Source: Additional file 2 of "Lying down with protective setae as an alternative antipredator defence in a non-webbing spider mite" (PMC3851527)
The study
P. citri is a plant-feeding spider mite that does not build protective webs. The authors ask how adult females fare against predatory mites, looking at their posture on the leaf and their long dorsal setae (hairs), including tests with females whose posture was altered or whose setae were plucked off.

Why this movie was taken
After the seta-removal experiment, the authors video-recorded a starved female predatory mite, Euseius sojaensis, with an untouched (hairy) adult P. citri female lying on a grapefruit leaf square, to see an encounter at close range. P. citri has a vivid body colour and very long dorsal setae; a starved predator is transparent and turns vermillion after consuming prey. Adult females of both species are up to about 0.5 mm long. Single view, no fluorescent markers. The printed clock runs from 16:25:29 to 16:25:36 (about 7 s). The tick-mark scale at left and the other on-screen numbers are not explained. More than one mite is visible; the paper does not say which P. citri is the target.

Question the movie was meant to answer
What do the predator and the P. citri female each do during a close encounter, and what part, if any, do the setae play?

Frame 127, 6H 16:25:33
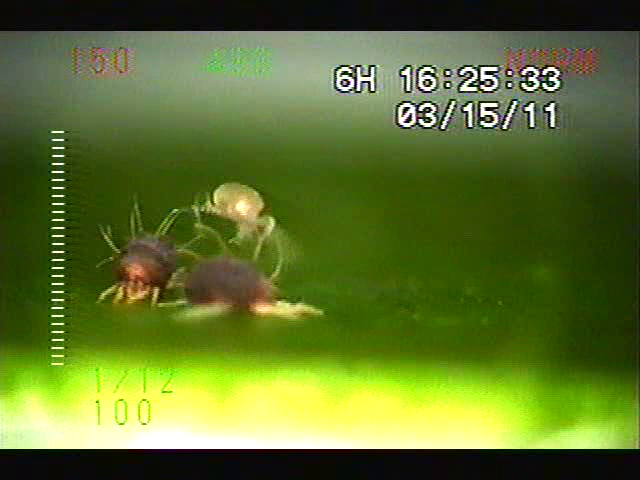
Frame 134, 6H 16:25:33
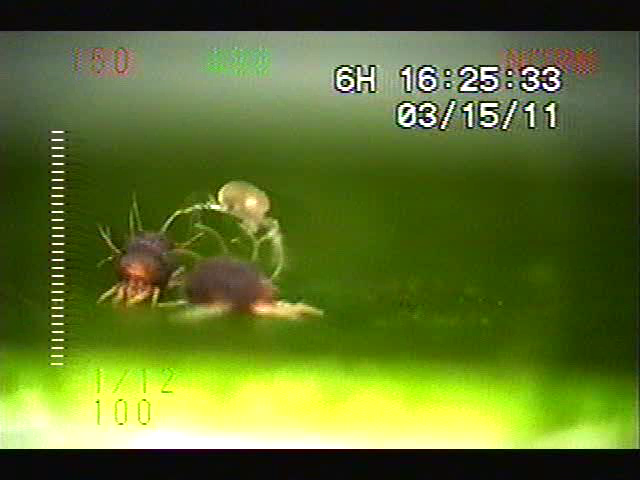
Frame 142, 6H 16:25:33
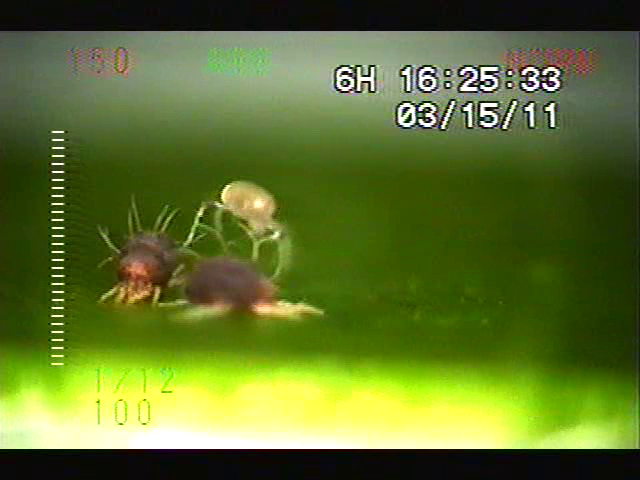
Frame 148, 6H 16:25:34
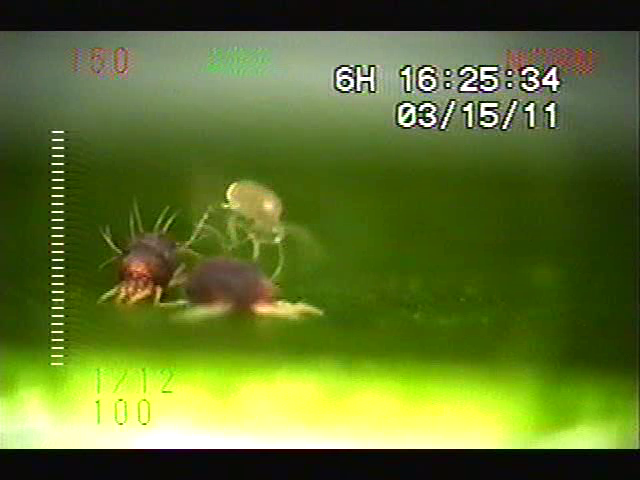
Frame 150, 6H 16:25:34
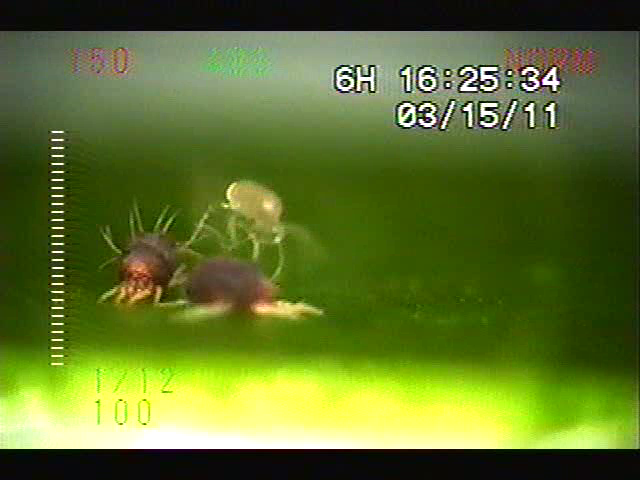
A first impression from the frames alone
Two setae are drawn into one curve by a departing predator, then recoil straight. Seen: two straight, separate setae (frames 118-129) give way to one continuous curved line running to the predator (131-135). They stand straight and separate again by about frame 141, farther from the predator, with no visible lasting bend. Inference: a trailing leg hooked or gathered both tips, loaded them elastically and let go. This is the clearest sign of mechanical contact in the movie, and it suggests the setae are compliant springs rather than rigid spikes. It happens as the predator leaves, so it does not show that the setae stopped an attack. Overlap of leg and setae in a single view remains possible.

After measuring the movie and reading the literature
Neighbour mite's hair bends under predator, springs back
In one filmed moment, one upright hair of a citrus red mite is apparently pulled over by a predatory mite's leg until it merges in the picture with the hair beside it, and within about a fifth of a second of the leg leaving it is back in place; the second hair does not measurably move.

One limit first: contact and elastic force cannot be tested in a single view, and one test I could run went against a simple pull. A predator leg lines up with the seta's tip in frames 73-94 while the seta stays in place, and leg brightness does not predict seta position (rho 0.20, p=0.35).

The predator stands over the front P. citri and reaches one leg toward the neighbouring female. Two of the neighbour's setae, left (L) and right (R), appear to collapse into one curve and separate again. This happens once.

The change is seen, not noise. The L-R gap can be measured in 3 of 3 sampled images just before, 0 of 3 during (130-136), 4 of 4 after, and 26 of 26 later; fits agree. It lasts about 0.3 s and is present in frame 131, where the codec refreshes.

The first description needs correcting: one of the two setae moves. The merged line stays within about 1 px of R's resting line except at the tip, where the leg joins. L had already shifted toward the predator, +4.4 px at frame 64 and +5.7 px at 127 against resting scatter of 0.3 px, and the gap fell to about 6 px. A synthetic line 8-10 px away would have been found; one closer than about 6 px would not. So "two into one" is the last, possibly small, step of a gradual approach. After the leg leaves, L is +1.8, +0.9 and -0.3 px from rest in successive images, about 0.2 s.

Other results weaken this. The gap drifted from 11 to 9.5 px before the leg settled, and the control setae changed their own spacing by about 1 px around the event. L's base is not visible during the merge, so movement in depth is possible.

I still favour a leg tip displacing L, which then recovered (0.75), because pure overlap cannot hide L's resting line and L shifted beforehand. Elastic loading, leg identity and whether the predator was departing are untested.

The source paper already says that P. citri setae are elastic and repel predators, citing this movie. Its marked time, 16:25:34, fits the predator's disappearance at frames 150-151, about 0.4 s later, over the front mite. Figures 1-5 show no deflection. The other movie cannot resolve bending. What is left is one seta of one neighbour in one event: a hint, not evidence, of shared protection.

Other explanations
(1) Pure overlap, both setae straight behind a leg throughout. For: the leg overlaps R's upper part, and the line is brighter there; alignment without deflection does occur at 73-94. Against: L at 8-10 px would be found 7/7; the gap narrowed before the merge. 0.1.
(2) Both tips hooked and bent. For: the merged line bends about 2 px at its tip row. Against: R stays within about 1 px of rest below the tip. 0.12.
(3) Pose or focus change of the neighbour. For: gap drifts 11.05 to 9.5 px early, and the control gap rises by about 1 px at 121-148. Against: the control gap widens while L-R narrows; the loss and return of L are abrupt. 0.08.
(4) Compression artefact. Against: refresh frame 131 and three image groups show it. 0.03.
(5) L pushed in depth, behind R or out of focus. For: no bent base visible at row 230. Still contact; included in the leading explanation and not separable.

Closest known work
PMC3851527 (source; opened) is the nearest: same movie, same claim of elastic setae that repel predators. What is left as new is only that a seta of the neighbouring female, not the one under the predator, moved and recovered, with pixel measurements (1 event).
PMC6983295 (dermestid hastisetae review; opened by keyword): setae as mechanical obstacle and entangling trap; detachable and barbed rather than springs.
PMC5587541 (spider mite aggregation under predation risk; only the abstract opening seen, a check, not opened): attack abatement in groups, not neighbours' setae.
Searches gave no other paper on deflection of single mite setae by a predator; they cover openly licensed papers only.

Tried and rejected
Leg brightness as predictor of the gap: no relation (rho 0.20, p=0.35), counted against the claim. Body registration as drift reference: noisy; replaced by control setae, whose own gap is not fully constant. First two-Gaussian fit missed two visible lines in 127/129, so its negatives were discarded; refitted. dL=3.2 at frame 133 comes from a weak peak about 7 units high, treated as spurious. Predator centroid was unstable and unused. Brightness addition cannot separate L from an overlapping leg.

